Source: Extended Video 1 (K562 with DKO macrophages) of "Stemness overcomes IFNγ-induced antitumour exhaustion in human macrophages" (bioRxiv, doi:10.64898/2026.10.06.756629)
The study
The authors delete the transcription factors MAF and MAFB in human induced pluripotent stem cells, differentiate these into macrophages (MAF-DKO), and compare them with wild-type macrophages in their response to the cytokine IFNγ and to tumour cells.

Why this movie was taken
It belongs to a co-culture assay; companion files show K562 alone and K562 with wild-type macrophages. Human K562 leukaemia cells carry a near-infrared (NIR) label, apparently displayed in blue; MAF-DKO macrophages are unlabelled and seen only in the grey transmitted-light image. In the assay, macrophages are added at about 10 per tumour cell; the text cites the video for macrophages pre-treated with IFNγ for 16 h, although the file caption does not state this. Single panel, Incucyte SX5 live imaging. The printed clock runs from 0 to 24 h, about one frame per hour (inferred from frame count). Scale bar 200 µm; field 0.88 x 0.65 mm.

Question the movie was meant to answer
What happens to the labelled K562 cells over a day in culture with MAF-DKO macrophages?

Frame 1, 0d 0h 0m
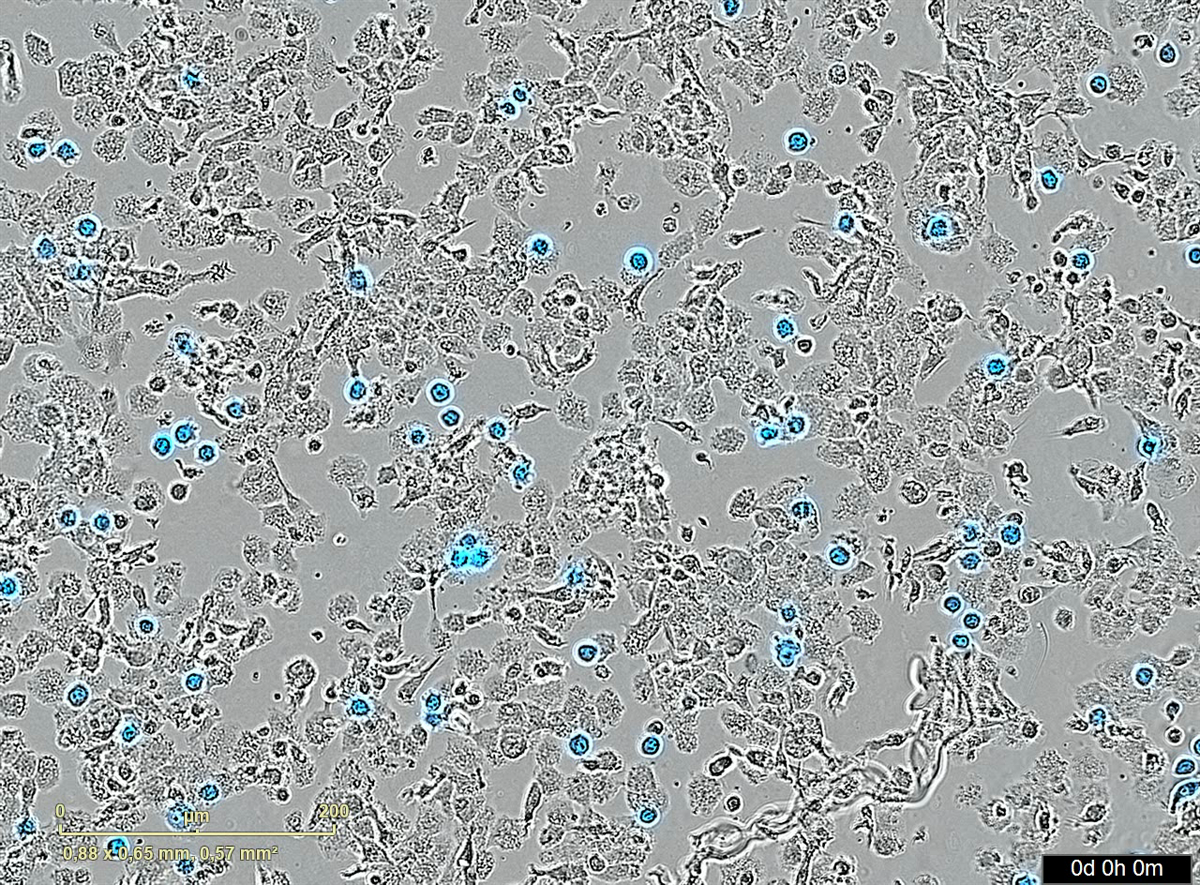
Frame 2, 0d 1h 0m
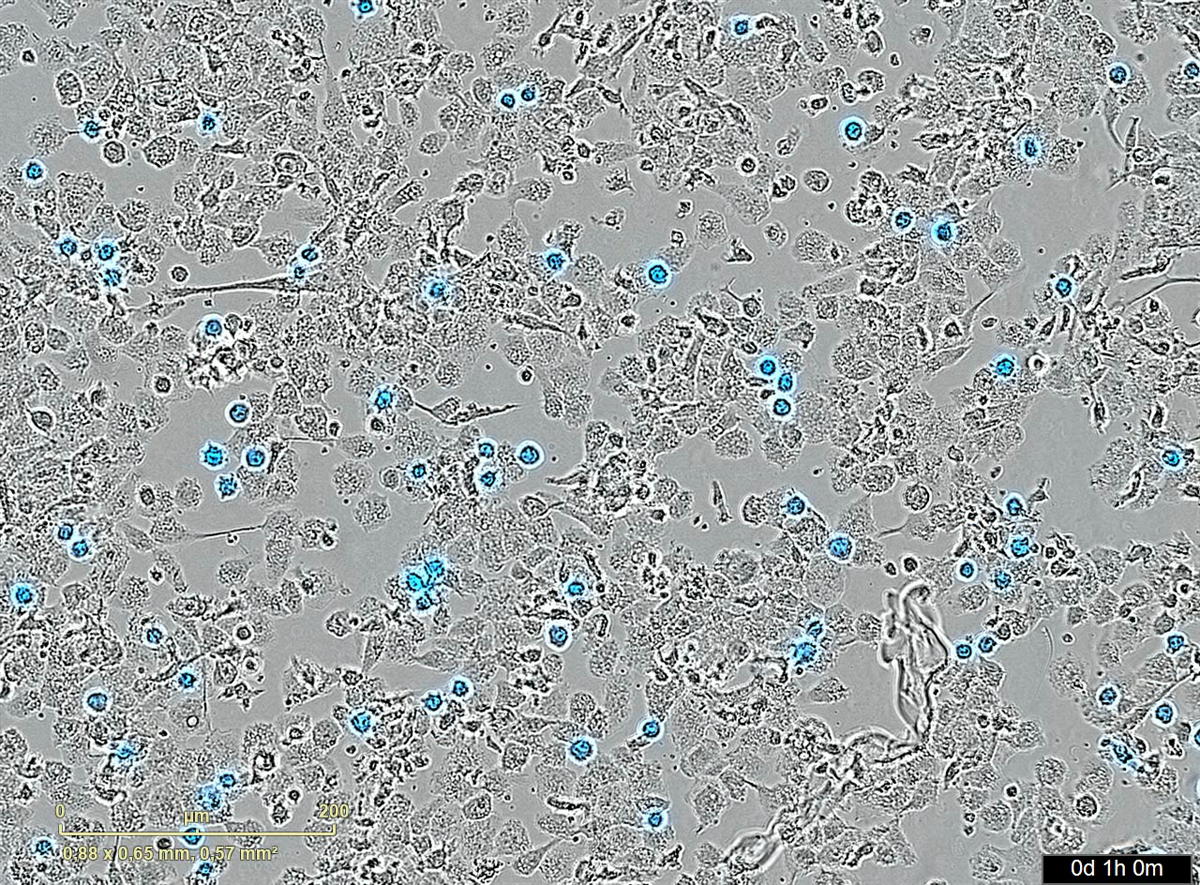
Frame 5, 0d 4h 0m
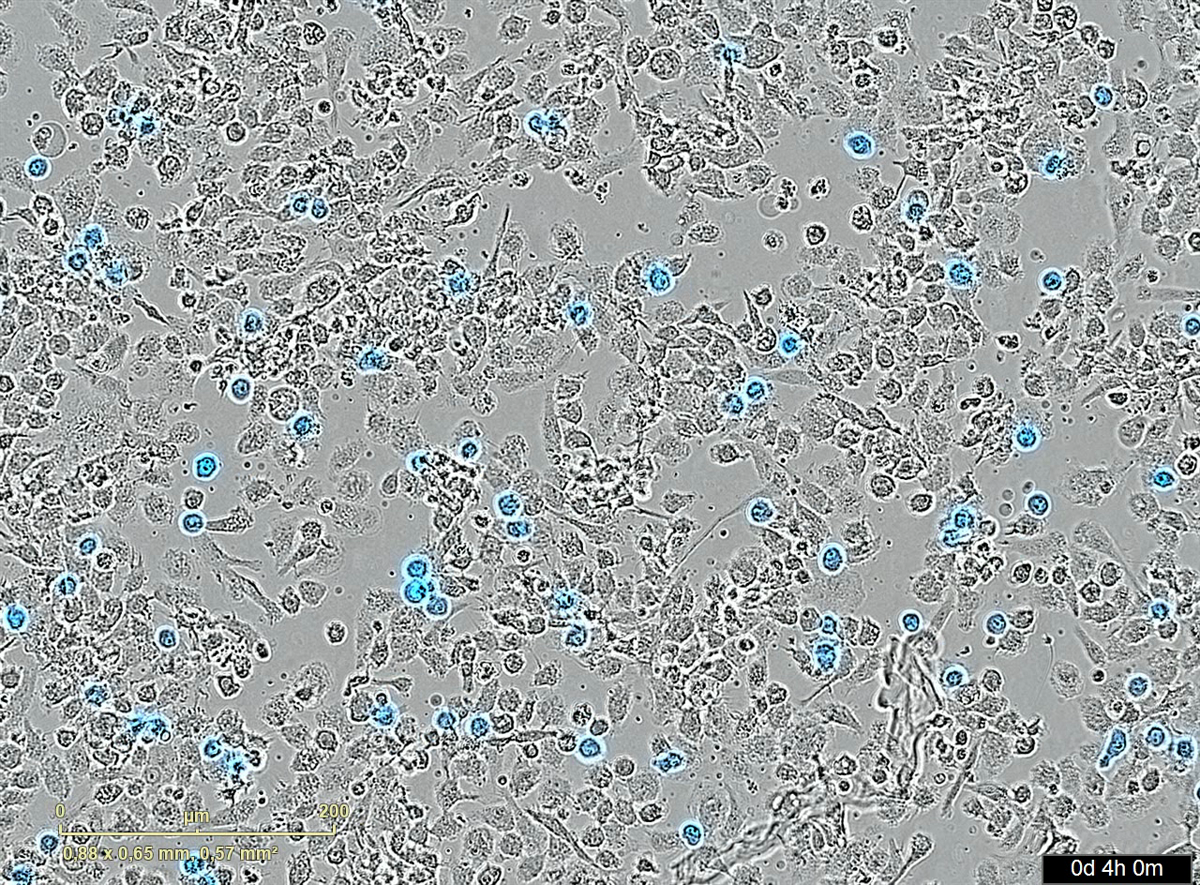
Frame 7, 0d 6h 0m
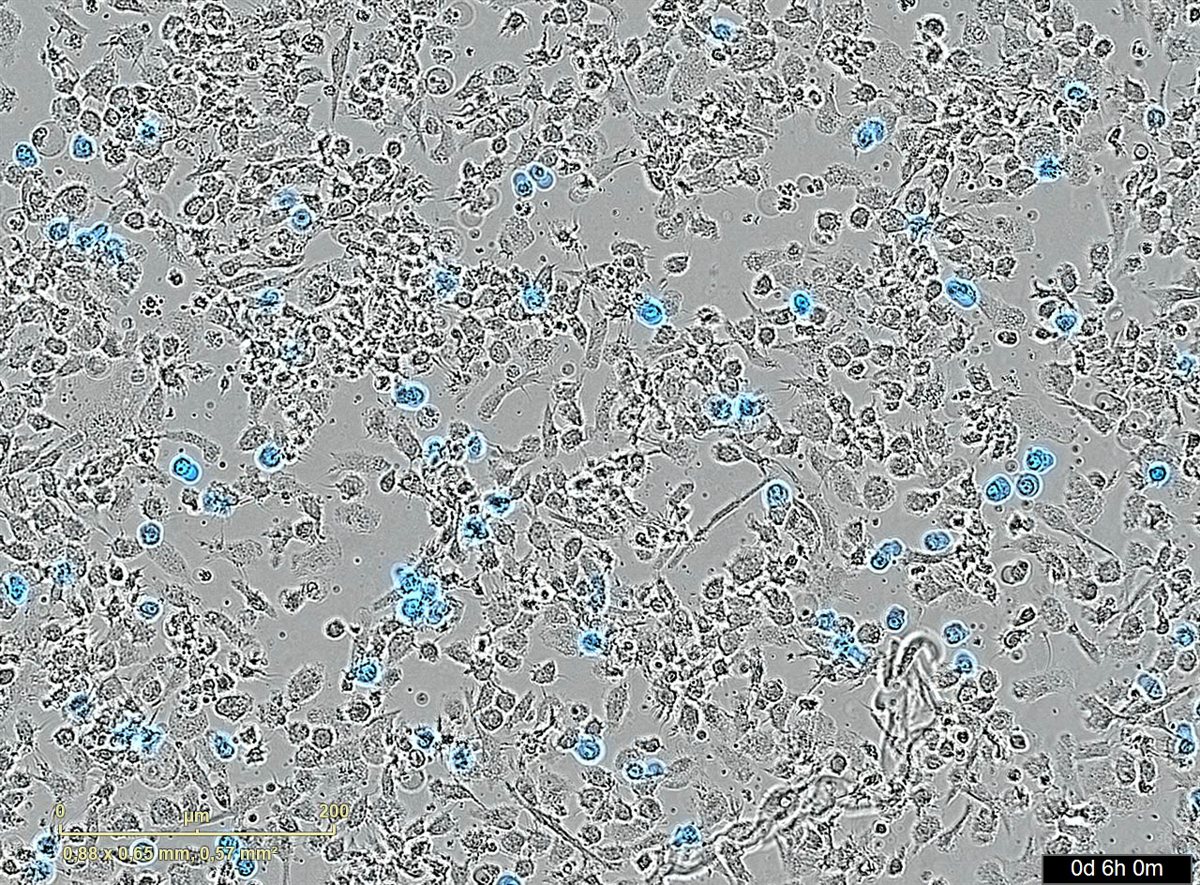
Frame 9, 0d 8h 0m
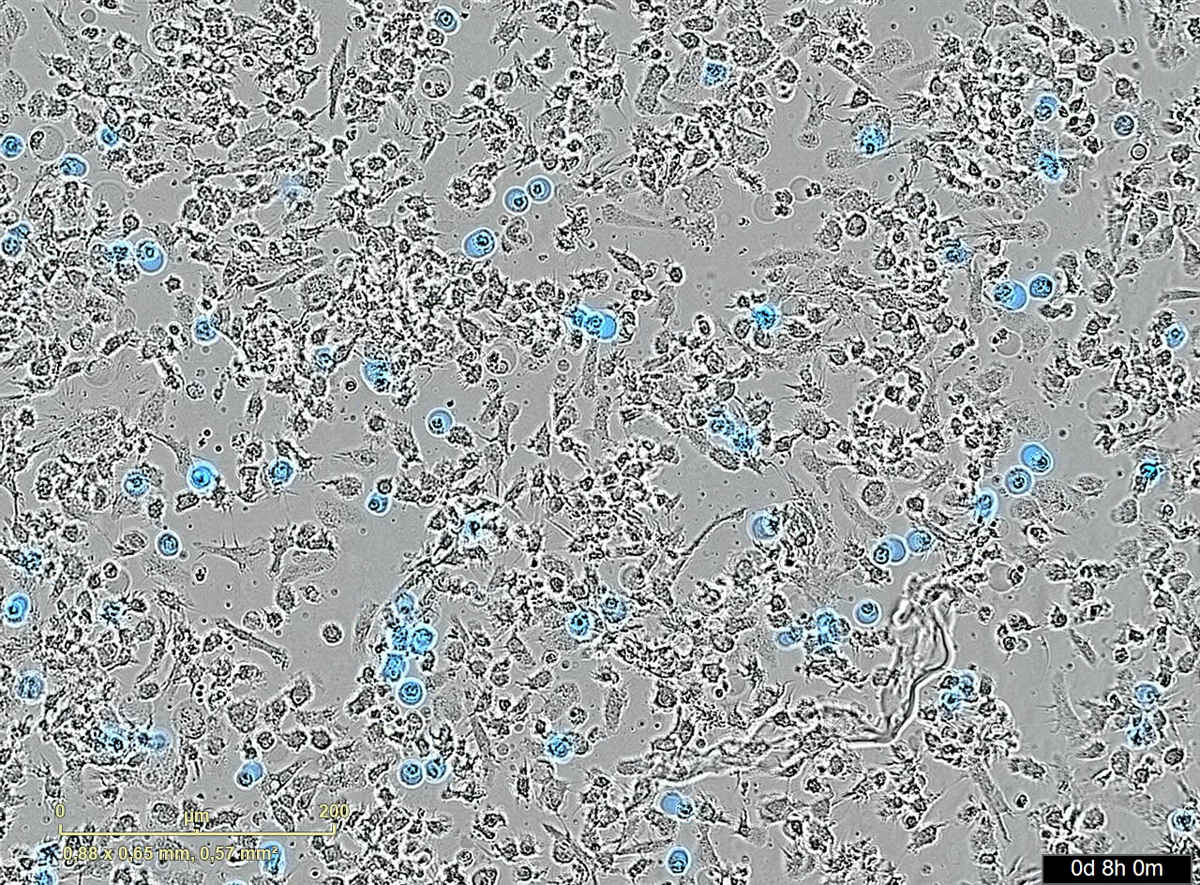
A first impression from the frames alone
K562 expansion stops hours before any K562 cell is lost, so growth arrest and killing look like two separate effects. Seen: about 70 labelled K562 bodies persist from 0 to 9 h, with total label unchanged. Companion counts: K562 alone go from about 80 to 160 in 24 h, so steady growth from 70 would give roughly 90 by 9 h. With wild-type macrophages the number is flat all day but the cells survive. Inference: macrophages of either genotype may impose an early arrest, while the DKO cells add a later lytic step. If so, the end-point count merges two mechanisms. Early losses balanced by divisions, or a recovery lag after plating, could also give a flat count.

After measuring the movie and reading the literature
Flat tumour-cell count partly hides swelling cells
With the engineered macrophages the number of labelled leukaemia cells stays flat for about nine hours, but by eight hours about half of the sampled cells (19 of 36) are visibly ballooned, so the later part of the plateau is not a healthy, growth-arrested population, and the earlier part is too noisy to prove arrest.

The tests that would settle this failed or could not be run: division could not be scored in the co-cultures, there is no viability dye, each condition has one field, and a test of whether early label spread predicts loss of the same cell was not significant and lost most tracks. What follows is therefore narrower than a mechanism.

The reader asked whether K562 growth stops well before killing. The plateau is there: 65 labelled bodies at 0 h and 63 at 9 h with MAF-DKO macrophages, then 5 at 24 h. A finer peak setting drifts up to 75 at 6 h, so 'flat' means within about 14%.

The later plateau is not a healthy arrested population. In shuffled tiles, clear balloons were 0 of 36 at 1 h, 0 of 36 at 4 h, 10 of 36 at 6 h and 19 of 36 at 8 h, against 2 of 36 at 8 h with WT. Body radius in the grey image, which does not use the label, rises from 11 to 14 px by 7-8 h and stays at 11-12 in both controls. Label area starts to rise earlier, 207 to 336 px by 3 h, but with little body swelling. That early spread may be injury, flattening or local defocus; WT cells show a weaker form.

The early plateau, before 5 h, is not explained by balloons. It also does not prove arrest. K562 alone rises from 73 to 96 in four hours while cells move into the field, so that start is not a clean growth rate. At its later rate of 0.02-0.03 per hour, the DKO field should hold 72-76 cells at 5 h; a count of 67 or fewer has probability 0.31 or 0.18 by counting noise.

An arrest by both genotypes is contradicted by the source paper: three-replicate curves show WT growing like K562 alone through a day, and the end point is 1.4-1.5 (Fig. 5b, Extended Data Fig. 6a). The published DKO curve is already about 0.6 at 8 h, unlike this movie. Counting threshold matters (DKO 1.02 or 0.55 at 8 h), but no tested threshold matched both published points.

A DKO-specific early arrest remains possible at about 20%. Monocytes inhibiting K562 DNA synthesis, alongside killing, are known (PMC1977957). The useful residue is modest: in this field a label count stays flat while about half the sampled cells balloon, so plateau length should not be read as a growth-arrest phase.

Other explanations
1. Arrest imposed by macrophages of either genotype (about 5%). For: flat WT and DKO fields. Against: Fig. 5a,b plot WT nearly as K562 alone through 24 h; Extended Data Fig. 6a gives WT about 1.4-1.5 at 24 h.
2. DKO-specific arrest in the first 0-5 h, separate from later lysis (about 20%). For: no growth at 0-4 h with 0/72 balloons; Fig. 5b has DKO near 1 at 4 h against about 1.2 for K562 alone; naive DKO macrophages slow growth in Fig. 5a. Against: the missing gain is within counting noise in this field, and label spread has already begun by 2-3 h.
3. Divisions balanced by early losses (about 10%). Linking gave 26 inner appearances and 27 losses in 8 h with DKO; most appearance tiles look like link errors. The same method in K562 alone gave 10-16 appearances and 8-14 losses per step, so it cannot decide.
4. Field sampling, influx or merged clusters alone (about 5%). Distorts the K562-alone start and, by inference, the WT count.
Recovery lag after plating cannot be tested with the influx present.

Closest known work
Nearest opened: PMC1977957 (passages). Human monocytes kill K562 (51Cr release) and inhibit its thymidine incorporation; cytostasis needs monocyte-target interaction; low-density K562 is instead stimulated. Same target and the same two readouts; differs in blood monocytes, no MAF/MAFB deletion, no imaging of single cells. What is left as new is only the visible order in one DKO field: label spread, balloons, then loss. PMC2011445 (passages): contact-dependent macrophage cytostasis without lysis of antibody-coated guinea-pig leukaemia cells. PMC5662546 (passages): mouse macrophages activated by IFNg plus TLR agonists; assay combines cytostatic and cytotoxic effects. PMC12613929 and PMC13673092 (not opened, search openings only): swelling and membrane rupture as steps of lytic death.

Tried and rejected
A smooth-patch texture metric missed balloons plain by eye. Sister-pair frequency rises in K562 alone (0.26 -> 0.62 by 9 h) but is near chance in both co-cultures, including WT that the paper plots as growing, so it cannot show absence of division. Birth/loss linking too noisy. Track-based survival against early label area: not significant and most links fail. Matching the paper's curve by threshold: no tested threshold gives both about 1 at 4 h and about 0.6 at 8 h, so I withdraw the claim that threshold explains the mismatch; well or field differences are as likely. Whole-image shifts were at most about 8 px per frame. Bleaching as a shared cause is not supported: K562 alone keeps its brightness.

